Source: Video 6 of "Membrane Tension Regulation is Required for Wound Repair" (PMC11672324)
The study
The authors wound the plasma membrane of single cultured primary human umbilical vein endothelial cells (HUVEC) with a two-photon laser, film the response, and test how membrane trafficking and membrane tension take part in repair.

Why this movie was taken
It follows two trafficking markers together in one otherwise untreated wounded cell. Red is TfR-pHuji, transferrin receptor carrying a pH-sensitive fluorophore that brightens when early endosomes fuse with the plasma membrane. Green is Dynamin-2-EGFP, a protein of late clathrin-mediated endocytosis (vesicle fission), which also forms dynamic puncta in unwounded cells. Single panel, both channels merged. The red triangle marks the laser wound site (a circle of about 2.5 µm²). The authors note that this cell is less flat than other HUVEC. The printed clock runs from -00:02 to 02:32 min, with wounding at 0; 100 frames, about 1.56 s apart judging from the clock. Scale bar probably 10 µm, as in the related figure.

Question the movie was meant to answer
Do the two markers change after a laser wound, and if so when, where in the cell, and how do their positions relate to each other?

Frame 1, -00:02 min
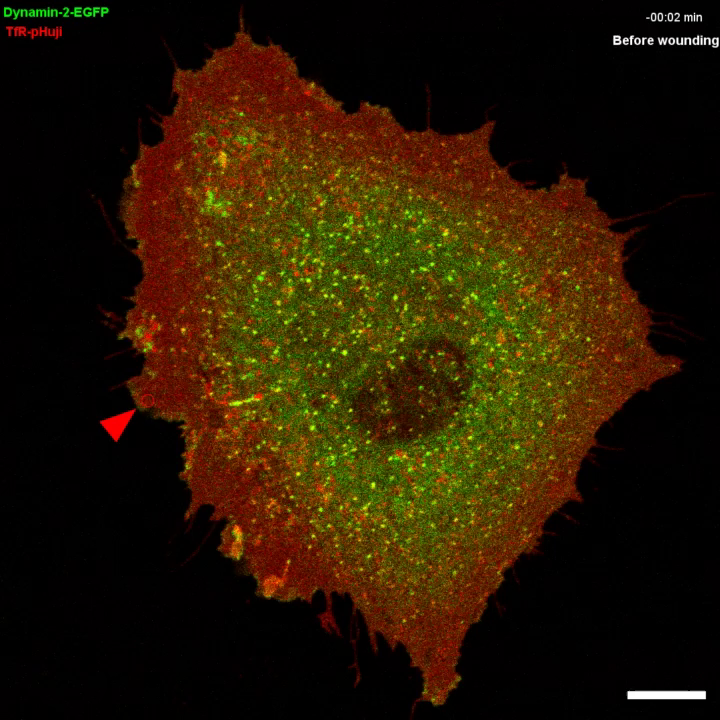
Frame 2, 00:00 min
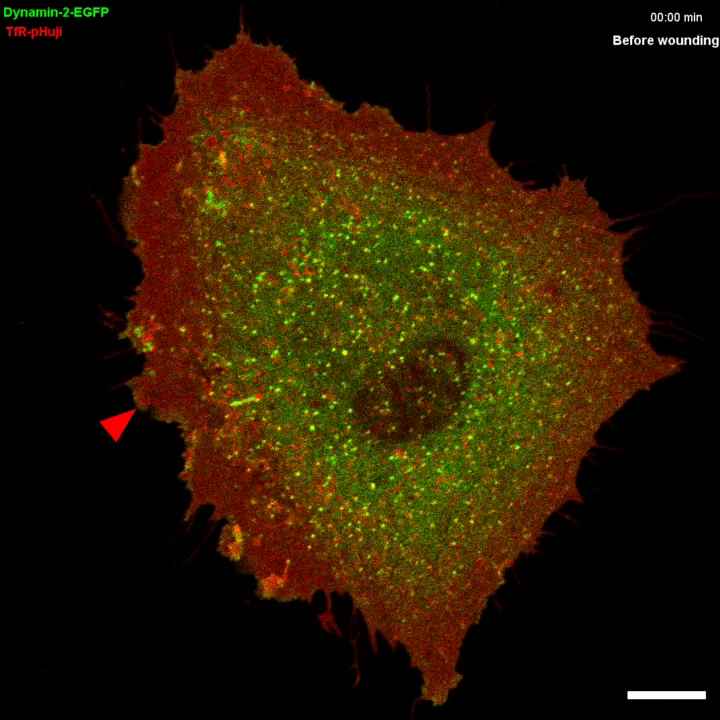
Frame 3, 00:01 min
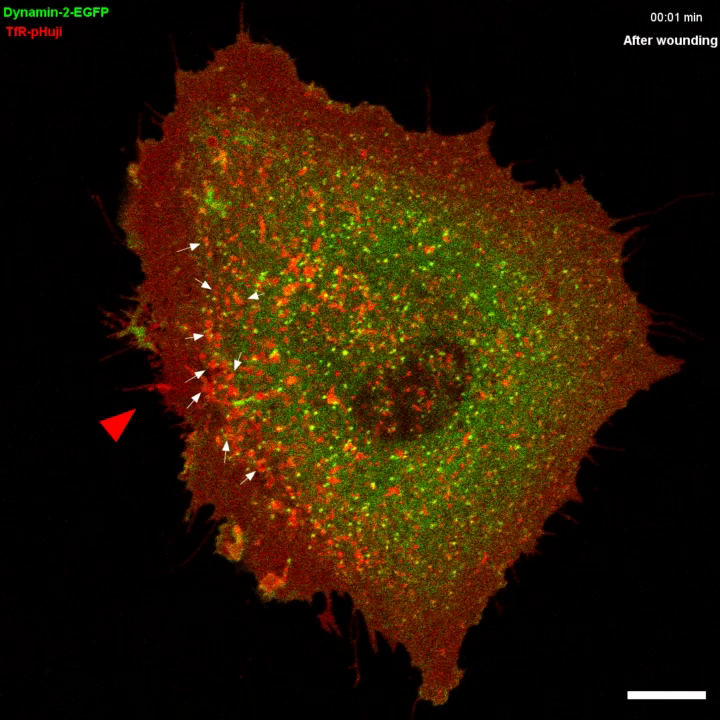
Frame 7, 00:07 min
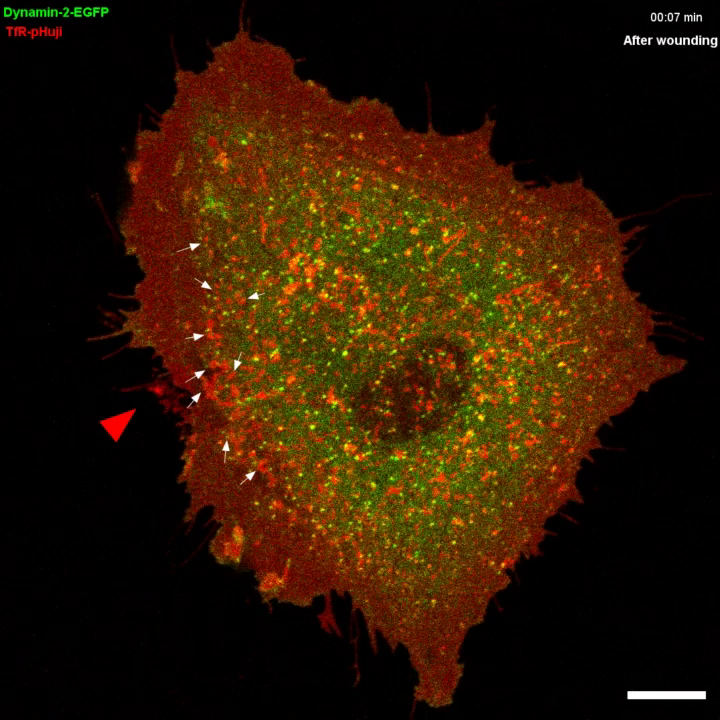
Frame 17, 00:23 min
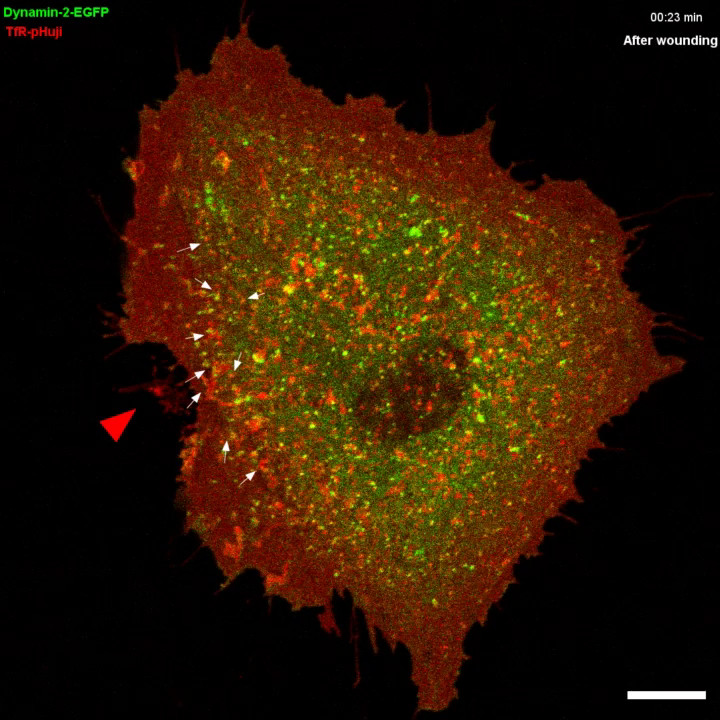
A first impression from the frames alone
Dynamin-2 puncta are lost beside the wound just as TfR membrane is exposed. Seen: dynamin puncta and the diffuse pool weaken near the wound in the first seconds while TfR is raised, then puncta return from about 00:15. The notes measured a fall of roughly 40% in puncta. Inference: a brief local shut-down of coated pits, by tension, calcium-driven lipid or phosphorylation changes, or cytosol leakage, would stop endocytosis from working against exocytosis. It would make the early response a two-sided switch and not just added exocytosis.

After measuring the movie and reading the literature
Endocytosis spots briefly fade beside a membrane wound
In four of four filmed cells, spots marking endocytosis (dynamin in three cells, AP-2 in one of those, clathrin in a fourth) fade or vanish near a laser wound within about ten seconds, more than they do far away; why, and whether the coats truly fall apart, is untested.

Beside the wound, dynamin-2 puncta do decline for some seconds. At 9-12 µm from the laser spot the count falls from 11 to about 6 by frames 7-12 and is back by frames 20-24; beyond 22 µm it stays near 0.9. Pre-wound puncta keep 0.56 of their local contrast near the wound at frame 7, against 0.84-0.90 further out. The diffuse pool drops by up to a fifth. TfR brightens in a single frame and dynamin bottoms out some ten seconds later, so the two are not simultaneous. Taken alone this cell is weak: few puncta, a threshold-dependent dip, and a late in-movie control in which eight puncta faded as much without a new wound.

The other cells carry the case. In four of four, spots lose more contrast near the wound than far away: dynamin-2 in three, AP-2 in one of these, clathrin in the fourth. In Video 2, dynamin spots drop to 8% at unchanged diffuse signal. In Video 4, some 24 AP-2 spots drop to 2-3 and then return. The stated refutation, clathrin staying while only dynamin falls, did not occur in the one clathrin cell.

Several measurements pull the other way. Distant spots also fall, to roughly half in Video 4 and two-thirds in Videos 2 and 3. Clathrin does not recover. Video 4 later loses spots everywhere. Spot width rises slightly in places, and site memory could not tell disassembly from a membrane that moved out of focus. That optical rival remains open at about one in four. Cytosolic Amph1 also falls by a quarter within 10 µm, so leakage or thinning contributes.

The source paper already plots the dynamin dip: the nearest circle of Figure 1D darkens after wounding and recovers by resealing, with no such dip at low laser power. It attributes early variation to bleaching and chance, and a legend says nothing changed. Figures S1, S4, S5 and S6 were not seen as images.

A pause in endocytosis after focal injury is known: in myoblasts, clathrin and caveolar endocytosis are suppressed within 30 s, alongside endosome exocytosis. What is left as new is the graded fading of coat spots themselves, including AP-2. The cause (calcium, lipids, tension) is untested in every movie opened, as is uptake; the 'switch' is inference. The next test is near-TIRF or z-stack imaging of AP-2 with a membrane marker, with and without calcium.

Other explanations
1. Height change or defocus of the lower membrane (0.27). FOR: the margin retracts; spots dim while the thick diffuse pool hardly does; in Video 4 near and far AP-2 dip and recover together, and spots are lost cell-wide by frame 60; width rises a little in places (main 0.53-0.56 to 0.59-0.61 µm at frames 12-16; Video 4 Dyn2 at 15-25 µm 0.48 to 0.56 µm at frame 9). AGAINST: AP-2 width does not rise (0.39-0.46 µm), though only above-threshold spots are measured; TfR looks crisp in the same zone (by eye, not measured); near-far gradient in 4 of 4 cells; Methods say drifting cells were removed.
2. Leakage or thinning as the whole cause (0.07). FOR: diffuse Dyn2 falls 16-20% near the margin, mostly cytosolic Amph1 to about 0.73x within 10 µm, Dyn2-pmCherry in Video 4 to 0.6-0.8x. AGAINST: Video 2 spots vanish at unchanged diffuse signal; AP-2 and clathrin fall with small diffuse changes.
3. Bleaching, the authors' explanation (0.05). FOR: clathrin in Video 3 never recovers. AGAINST: loss builds over several frames; Dyn2 and AP-2 rise again.
4. Overlay, threshold or ordinary turnover on small counts (0.01 for the set; higher for the main movie alone).

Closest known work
PMC10667805 (2023; opened at keyword passages). Same: focal injury of C2C12 myoblasts lowers endocytosis (WGA uptake 13% to 6% of membrane in 3 min), suppresses clathrin and caveolar endocytosis within 30 s with recovery near 3 min, alongside calcium-triggered early-endosome exocytosis. This is already the 'two-sided switch'. Differs: scored by uptake and the fraction of structures that moved; no coat disappearance, distance gradient, or AP-2/dynamin-2 loss in the passages read. Left as new: the graded fading of the coat spots themselves.
PMC11672324 (source, opened): plots the dynamin-2 dip; ascribes it to bleaching and chance.
Search result only, not opened: PMC10161044 (early-endosome exocytosis in HUVEC repair); PMC6215411 (listeriolysin O, no increased endocytosis); PMC3460999 (ionomycin PI(4,5)P2 depletion, mechanism lead).

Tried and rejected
- First-guess wound centre, replaced by the circle drawn in frame 1.
- Registration for drift: output cut off, no claim.
- Site memory to separate disassembly from defocus: inconclusive. At frame 24 the match to pre-wound AP-2 positions is 0.22 near and 0.23 far; main Dyn2 0.17 near v 0.27-0.34 far.
- Turnover control inside the main movie: from frame 61 near-zone puncta fade as much as after wounding (0.44, n=8), against a unique wound effect in this cell.
- Amph1 spots as a pre-wound coat marker: rejected, mostly cytosolic.
- Four searches found no direct report of coat loss at a wound; abstracts only, so absence is weak evidence.

